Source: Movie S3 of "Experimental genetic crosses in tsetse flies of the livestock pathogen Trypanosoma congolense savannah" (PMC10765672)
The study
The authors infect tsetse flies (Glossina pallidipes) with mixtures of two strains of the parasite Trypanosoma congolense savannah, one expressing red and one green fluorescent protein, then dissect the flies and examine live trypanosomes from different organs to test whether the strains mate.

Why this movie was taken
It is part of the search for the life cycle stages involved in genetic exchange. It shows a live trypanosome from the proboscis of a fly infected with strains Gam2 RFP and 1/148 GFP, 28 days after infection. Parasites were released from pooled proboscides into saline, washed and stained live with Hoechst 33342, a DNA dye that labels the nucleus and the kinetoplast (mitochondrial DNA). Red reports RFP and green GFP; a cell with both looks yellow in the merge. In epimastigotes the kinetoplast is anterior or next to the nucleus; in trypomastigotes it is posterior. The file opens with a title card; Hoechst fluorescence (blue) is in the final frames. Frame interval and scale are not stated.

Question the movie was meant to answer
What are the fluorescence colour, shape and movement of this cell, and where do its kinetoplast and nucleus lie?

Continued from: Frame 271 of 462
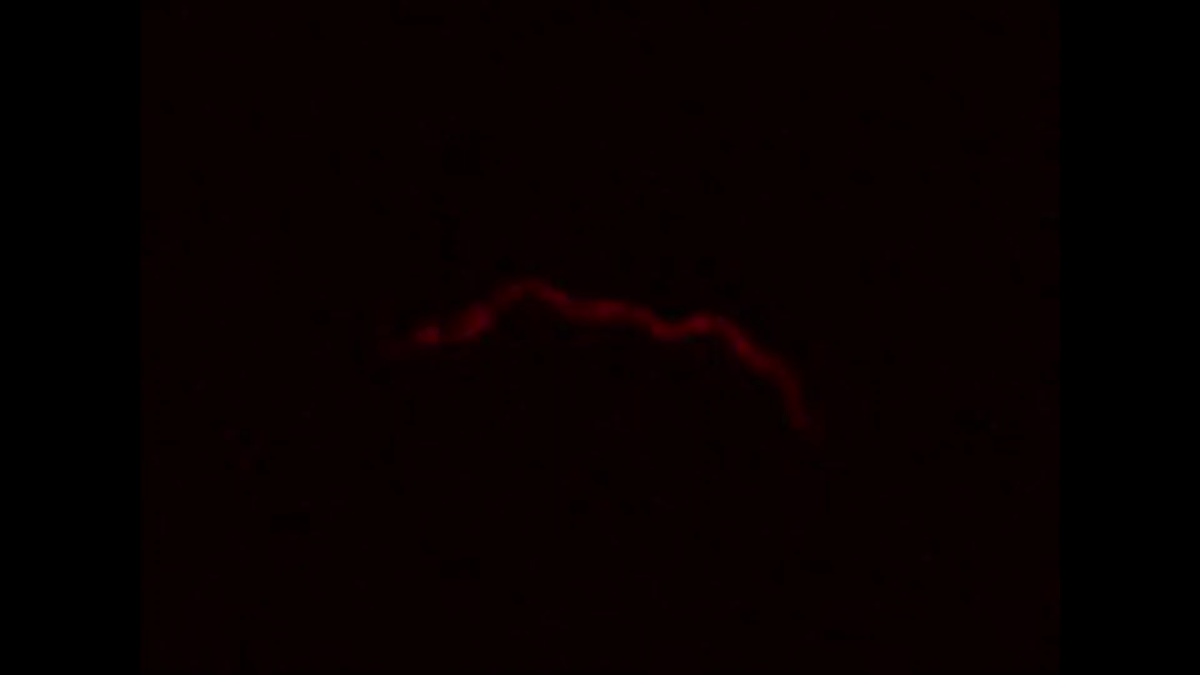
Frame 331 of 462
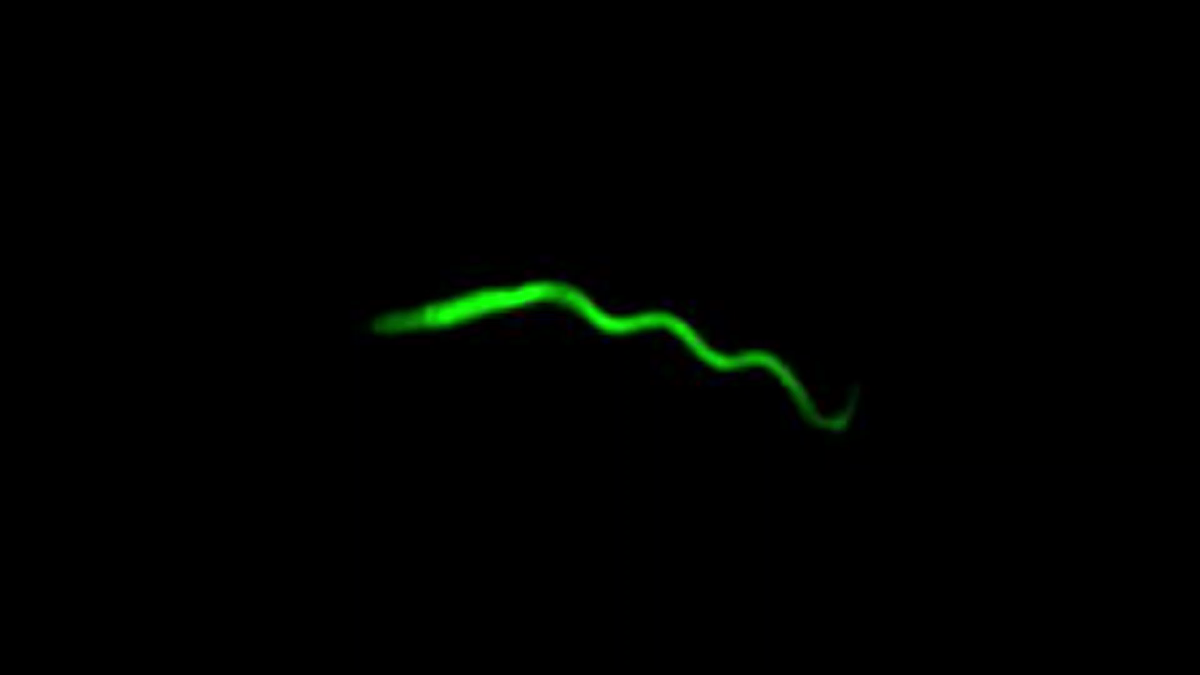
The trypanosome also contains GFP, which fills one continuous body from the blunt end to the hooked tip. With the earlier RFP signal, this supports both strains' reporters sharing one cytoplasm, as expected of a hybrid, although cytoplasmic transfer remains possible. RFP looks much weaker, but expression, exposure and bleaching could explain that. Leakage of GFP into the RFP view is unlikely to account for it: in another movie of this cross, cells with only GFP almost vanish in the RFP view, and here the two proteins are distributed differently.

GFP is brightest in the thick region behind the blunt end, where there is probably more cytoplasm. RFP is weak in two stretches: a short one about a tenth of the body length from the blunt end, and a longer one just behind the first crest. Both keep their place along the body in every RFP view while the cell bends, so they may be organelles that exclude RFP. GFP shows no matching gap in the longer stretch, even in its first, unsaturated view.

The cell keeps beating in both views. Its bends deepen and relax and the free blunt end swings over about a tenth of the body length, while the front holds its place, consistent with anchoring. Organelle order awaits Hoechst.

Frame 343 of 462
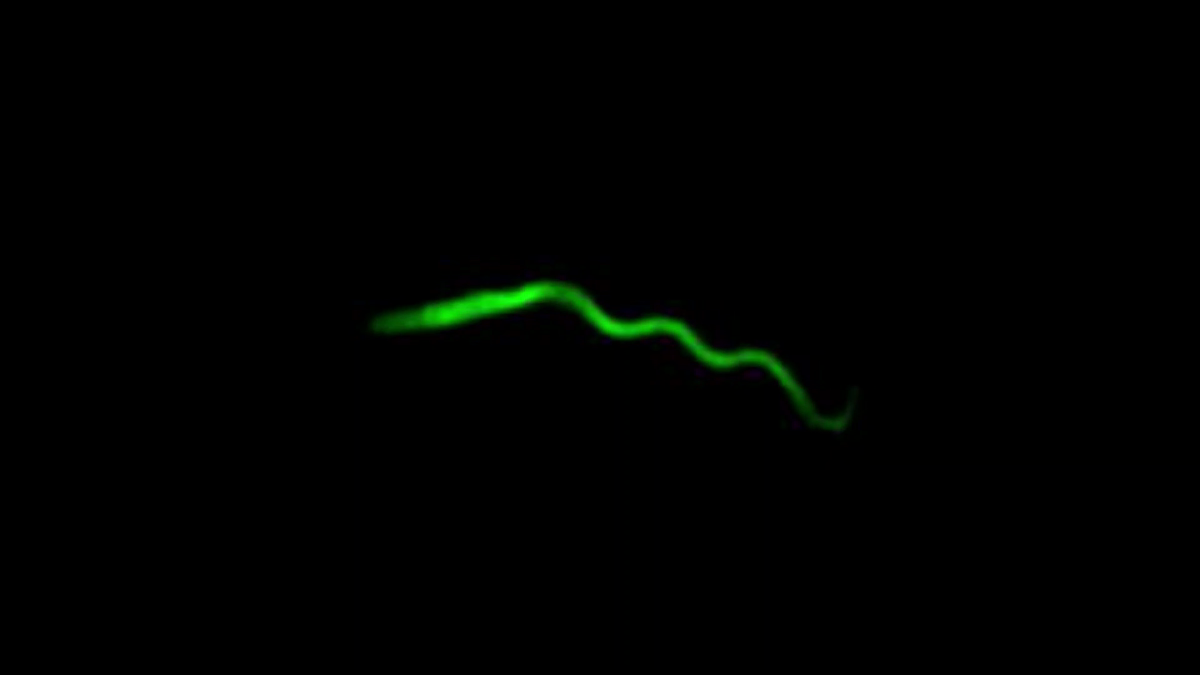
The trypanosome is still alive and beating in place. Its free blunt end swings to one side and back within the interval, ending close to where it began, while the hooked tip hardly moves. The bends between them shift only slightly and the middle one becomes shallower. This again fits bending against an anchored front, but the swing is too small and too coarsely sampled to give a wave direction.

GFP dims modestly along the whole body, probably through bleaching under continuous illumination; a living cell would not lose this much protein so quickly by turnover. The lower signal reveals structure: GFP drops abruptly in the short blunt tip, and a dimmer segment persists at the first crest, just ahead of the thick region. These features stay with the cell and could reflect organelles that displace cytoplasm, thinner body or focus. Because small free GFP normally enters nuclei, a dim patch cannot be called the nucleus. Hoechst can test both positions.

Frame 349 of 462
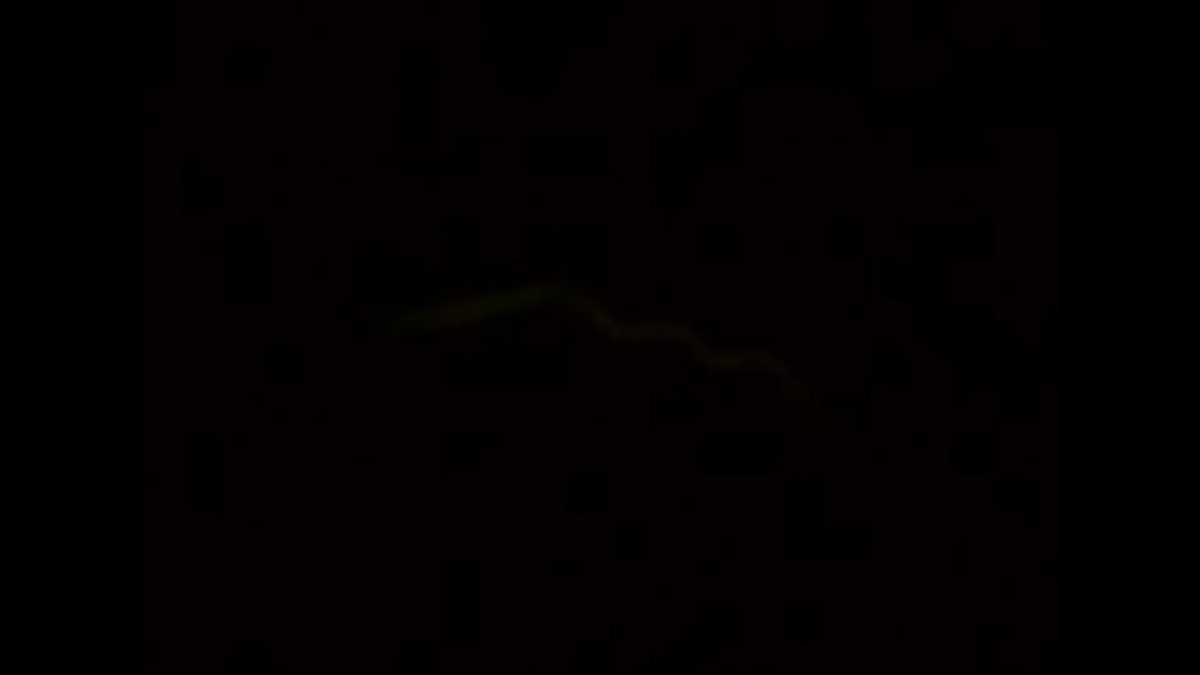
The trypanosome has not lost its GFP. Its signal falls by more than four-fifths in a single step to a barely detectable trace, far too fast for protein turnover, so illumination or the imaging view has most likely been switched. The earlier dimming was different: it came in small, regular steps of about a tenth while the view stayed the same, so bleaching is still its best explanation.

The remaining trace follows the same single body, with the blunt end, first crest and tapered front close to where they were. The bends nearer the front look flatter, but the trace is too coarse to count this as a beat, and the fine hook is too faint to follow.

RFP and GFP both rise slightly above the even background tint along most of the body, as one shared cytoplasm would give. The signals are too faint to give their balance, or to show RFP at the two ends. The nucleus and kinetoplast remain unseen.

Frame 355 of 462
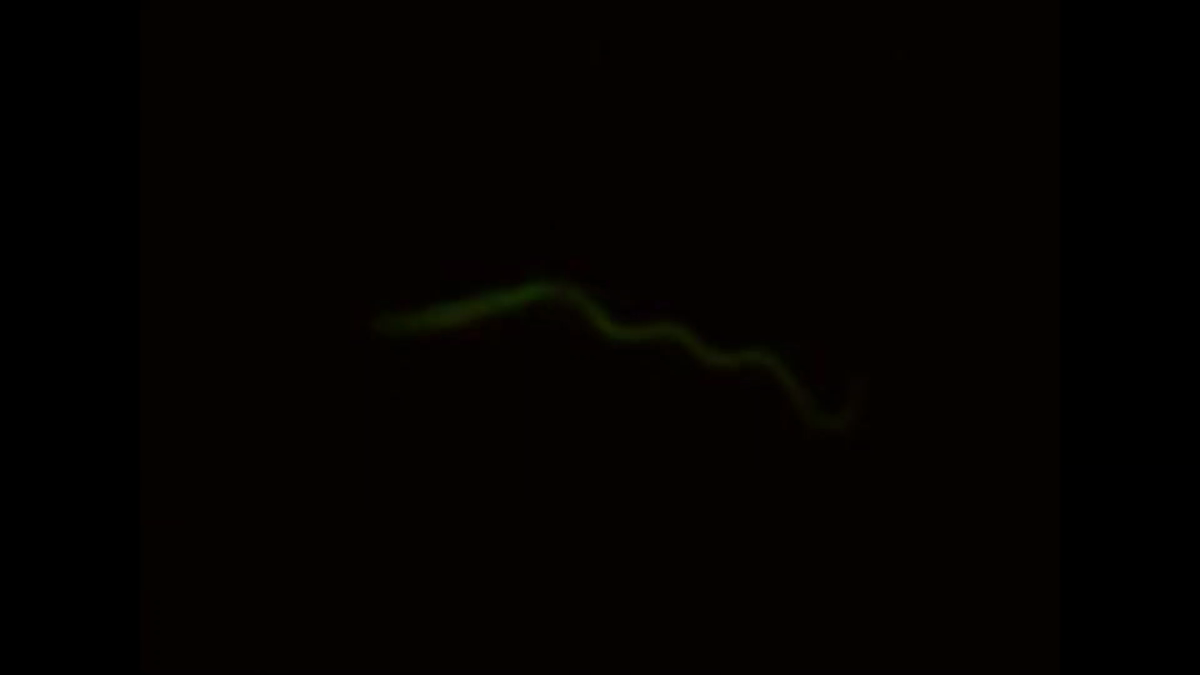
The trypanosome probably holds GFP and RFP together through most of one cytoplasm, as expected if both reporters are made in, or delivered to, the same cell. The signal is returning along the same continuous body in nearly the same posture, with the hook visible again. This confirms that the near-disappearance was an imaging transition and suggests that a merged view is fading in. The background is tinted here too, but RFP rises above it along the body, so the tint alone does not explain the mixture. The merge is still dim, so the balance of the two proteins remains uncertain.

RFP's share of the signal drops by about a third between the thick region and the first crest, where RFP was also weak while the cell was beating, and recovers on both sides. That stretch could be the nucleus, if GFP enters it more freely than RFP. Size may not be the reason: the monomeric RFP used in similar *T. brucei* crosses (PMC2276490) is close to GFP in size, and the type used here is not stated. Movement between sequential exposures could also offset the signals. Hoechst can test this. No clear beat occurs.

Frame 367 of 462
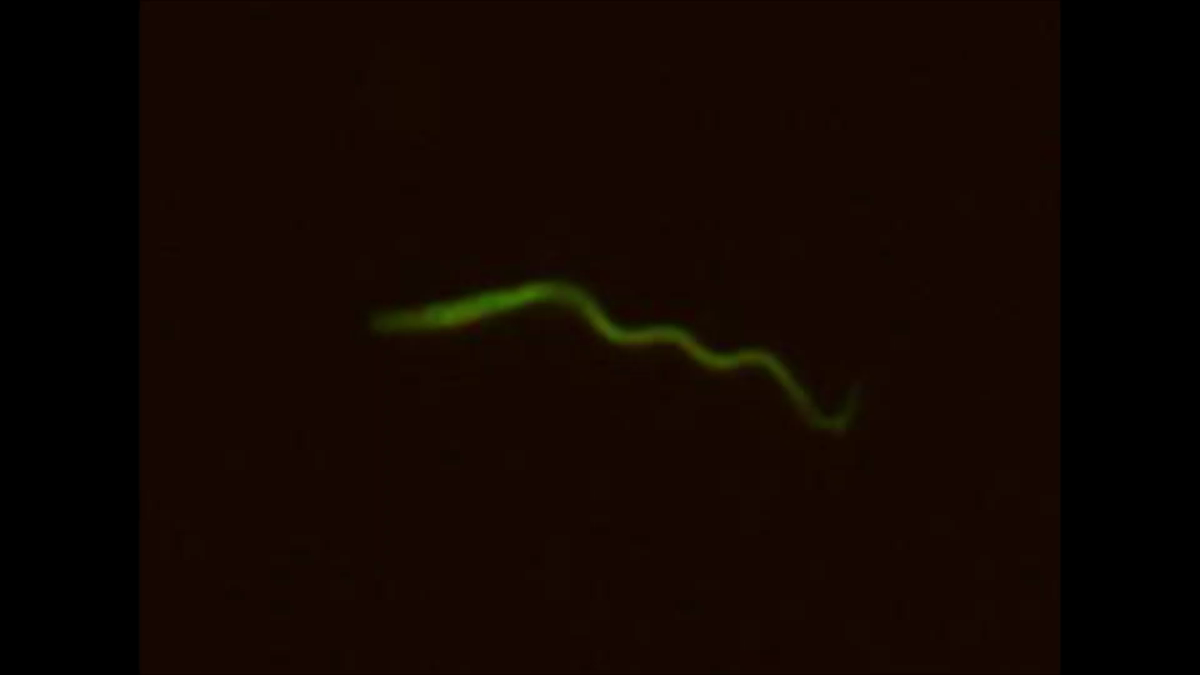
The trypanosome most likely carries both reporters in a single cytoplasm, and the brighter merge makes this clearer. RFP and GFP overlap along the bends between the thick posterior region and the front, with no second cell outline to explain the mixture. GFP dominates in the thick region, while RFP lies slightly toward one edge of its forward part. This sideways offset is local and no more than about a sixth of the body width, and elsewhere the two signals nearly line up. Movement between exposures therefore does not easily explain a long GFP-rich stretch, whereas an organelle pushing RFP to one side would fit. The suggestion that this stretch is the nucleus still stands, awaiting Hoechst.

The whole merge, including its RFP-like background tint, is now stronger. RFP still rises above that tint along the body, though its contribution at the dim blunt tip and hook remains uncertain. Inherited genes and cytoplasmic transfer are still not separated.

The bends and both ends hold their positions while only brightness jumps. The cell may be pausing, or this may be a still merge, so it says nothing new about beating.

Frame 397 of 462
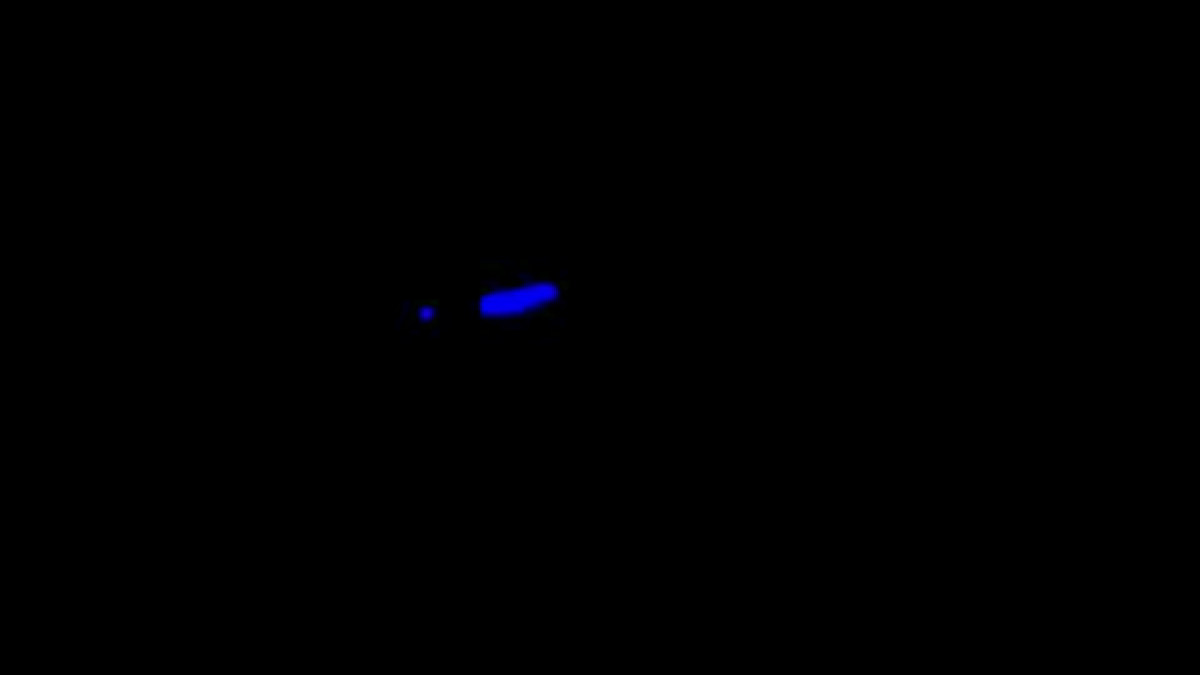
The trypanosome shows trypomastigote organisation: Hoechst marks one small kinetoplast near the blunt end and one elongated nucleus ahead of it, toward the hooked front. This view has no cell outline, so I am matching it to the preceding posture. The order also depends on the blunt end being posterior, which the thin, DNA-free hooked front supports. In an epimastigote, the kinetoplast would lie beside or anterior to the nucleus.

One nucleus and one kinetoplast give no sign of late division, or of a recent fusion with two separate nuclei. They do not show whether both parental genomes are present, and the saturated Hoechst signal cannot measure ploidy.

The nucleus, about a seventh of the body length, lies in the GFP-rich thick region and reaches the first crest, probably stretched within the slender body. It coincides with the longer stretch where RFP was weak and GFP was not, and the kinetoplast coincides with the shorter RFP gap. GFP therefore probably enters the nucleus more freely than RFP, for a reason the movie does not show. Beating cannot be judged here.

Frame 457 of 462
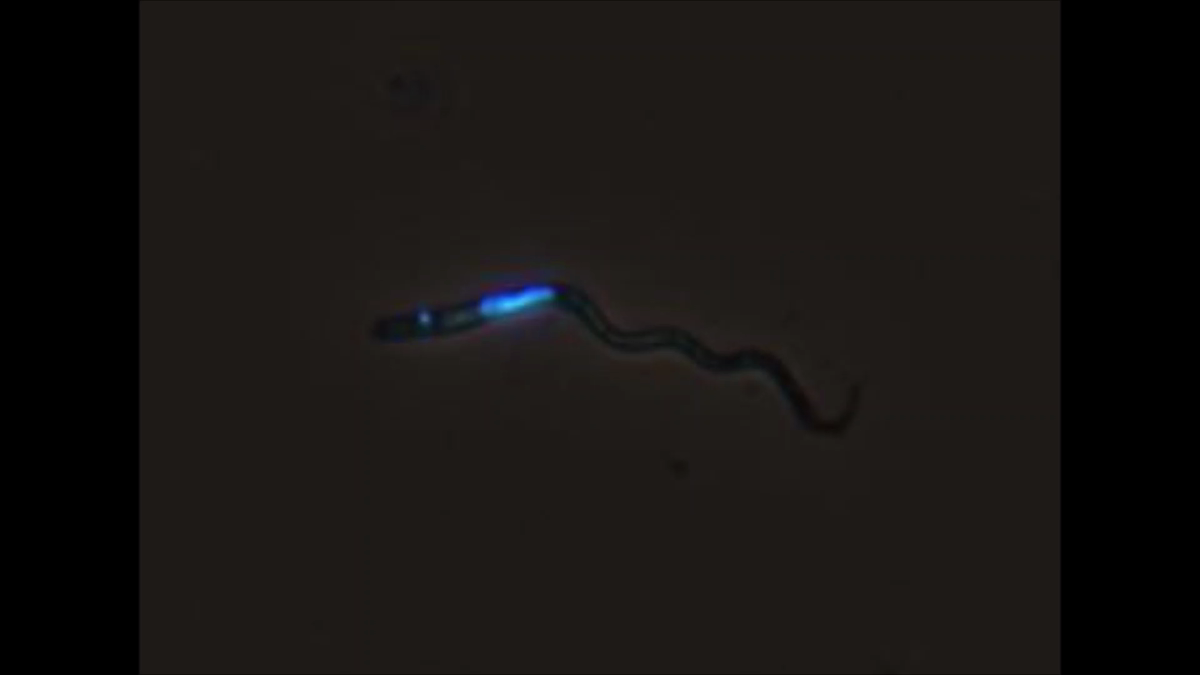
The trypanosome is best read as a long trypomastigote, now that Hoechst can be placed within its outline. The single kinetoplast sits inside the body, short of the blunt tip; the elongated nucleus lies ahead of it and reaches the first crest, leaving a long DNA-free front. This confirms the posture matching I had to assume before.

The kinetoplast also marks where the flagellum should start. The flagellum itself is not resolved, but the active bends seen earlier along the thin front fit it running from there toward the hook, making the blunt end posterior. If the hooked end were instead posterior, the same order would be epimastigote-like, and some *T. congolense* epimastigotes do have very long posterior ends; those bends argue against it. In the same work, long trypomastigotes in the proboscis have an elongated nucleus, with both organelles toward the posterior as here, and probably arrived from the proventriculus (PMC3384477).

The bends hold still here, but this may be a still overlay, so beating cannot be judged. Probable shared RFP and GFP plus one nucleus and one kinetoplast fit a hybrid or descendant, but cytoplasmic transfer remains possible and mating itself is not shown.

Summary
The parasite is a single *T. congolense* cell whose flagellum bends its long, flexible body. Its organelle order shows its developmental form. After the title (to frame 90), the cell is in view from frame 91, blunt at one end and hooked at the other. From frame 91 to 259 it beats without swimming: bends shift first toward the hook (to 151), then toward the blunt end (to 211), then deepen (to 259). The front third or quarter stays in place, and the hook holds its place to frame 457, so the front is probably stuck.

After a dark imaging transition (265), RFP signal traces the body (271–312), then GFP (313–348), with beating still visible in these views. The merge (349–367) places both signals along most of one body. Hoechst (397–457) shows one kinetoplast near the blunt end and one elongated nucleus ahead of it, leaving a long DNA-free front. The cell probably shares both parents' reporters, as a hybrid or its descendant would, but mating itself is not seen. The frame interval is unstated and each image is held for six frames, so rates are unknown and movement is coarsely sampled.

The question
The movie answers this partly: clearly for shape, fairly well for organelles and colour, less well for movement.

- Colour: RFP and GFP very probably share one cell (271–367). RFP looks weak, but its distribution differs from GFP's, and GFP-only cells in another movie of this cross almost vanish in the RFP view, so leakage is an unlikely explanation. A tinted background still leaves RFP uncertain at the two ends.
- Shape: The cell is long, slender and serpentine (91).
- Movement: It bends actively without net swimming (91–259, 271–343). Free swimming cannot be judged.
- Organelles: The kinetoplast lies nearer the blunt end than the nucleus (397, 457). This is trypomastigote order if the blunt end is posterior, which shape and bending support, although the flagellum is not resolved. It matches long trypomastigotes described in the proboscis (PMC3384477).

Inherited genes and cytoplasmic transfer are not separated.

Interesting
1. The two reporters seem to differ in nuclear access. RFP is weak in two stretches that keep their place along the beating body (271–312) and that coincide with the later Hoechst nucleus and kinetoplast (397); GFP stays bright over the nucleus. That the patterns match is fairly certain; the cause is not. Size alone may not explain it, since monomeric RFP is close to GFP in size and the type used is not stated. Simultaneous two-colour confocal imaging with Hoechst, including single-reporter parents, would test this.

2. The hooked front stays fixed while the rest beats (91–343). This could be flagellar attachment, which matters in the proboscis, or simple sticking to glass. *T. congolense* from the proventriculus does attach to glass by its anterior end (PMC5957336). That the tip is held is fairly certain; its cause is not. Compare coated and uncoated glass, gentle flow, and electron microscopy for attachment structures.

3. Bends shift in opposite directions (91–151, then 151–211). The flagellum may reverse its wave, as *T. brucei* does when it reorients (PMC9536576), perhaps because the front is held, but coarse sampling and elastic recoil could mimic this. Confidence is low as to cause. High-speed imaging of free and tethered cells, tracing the flagellum's curvature, would decide.

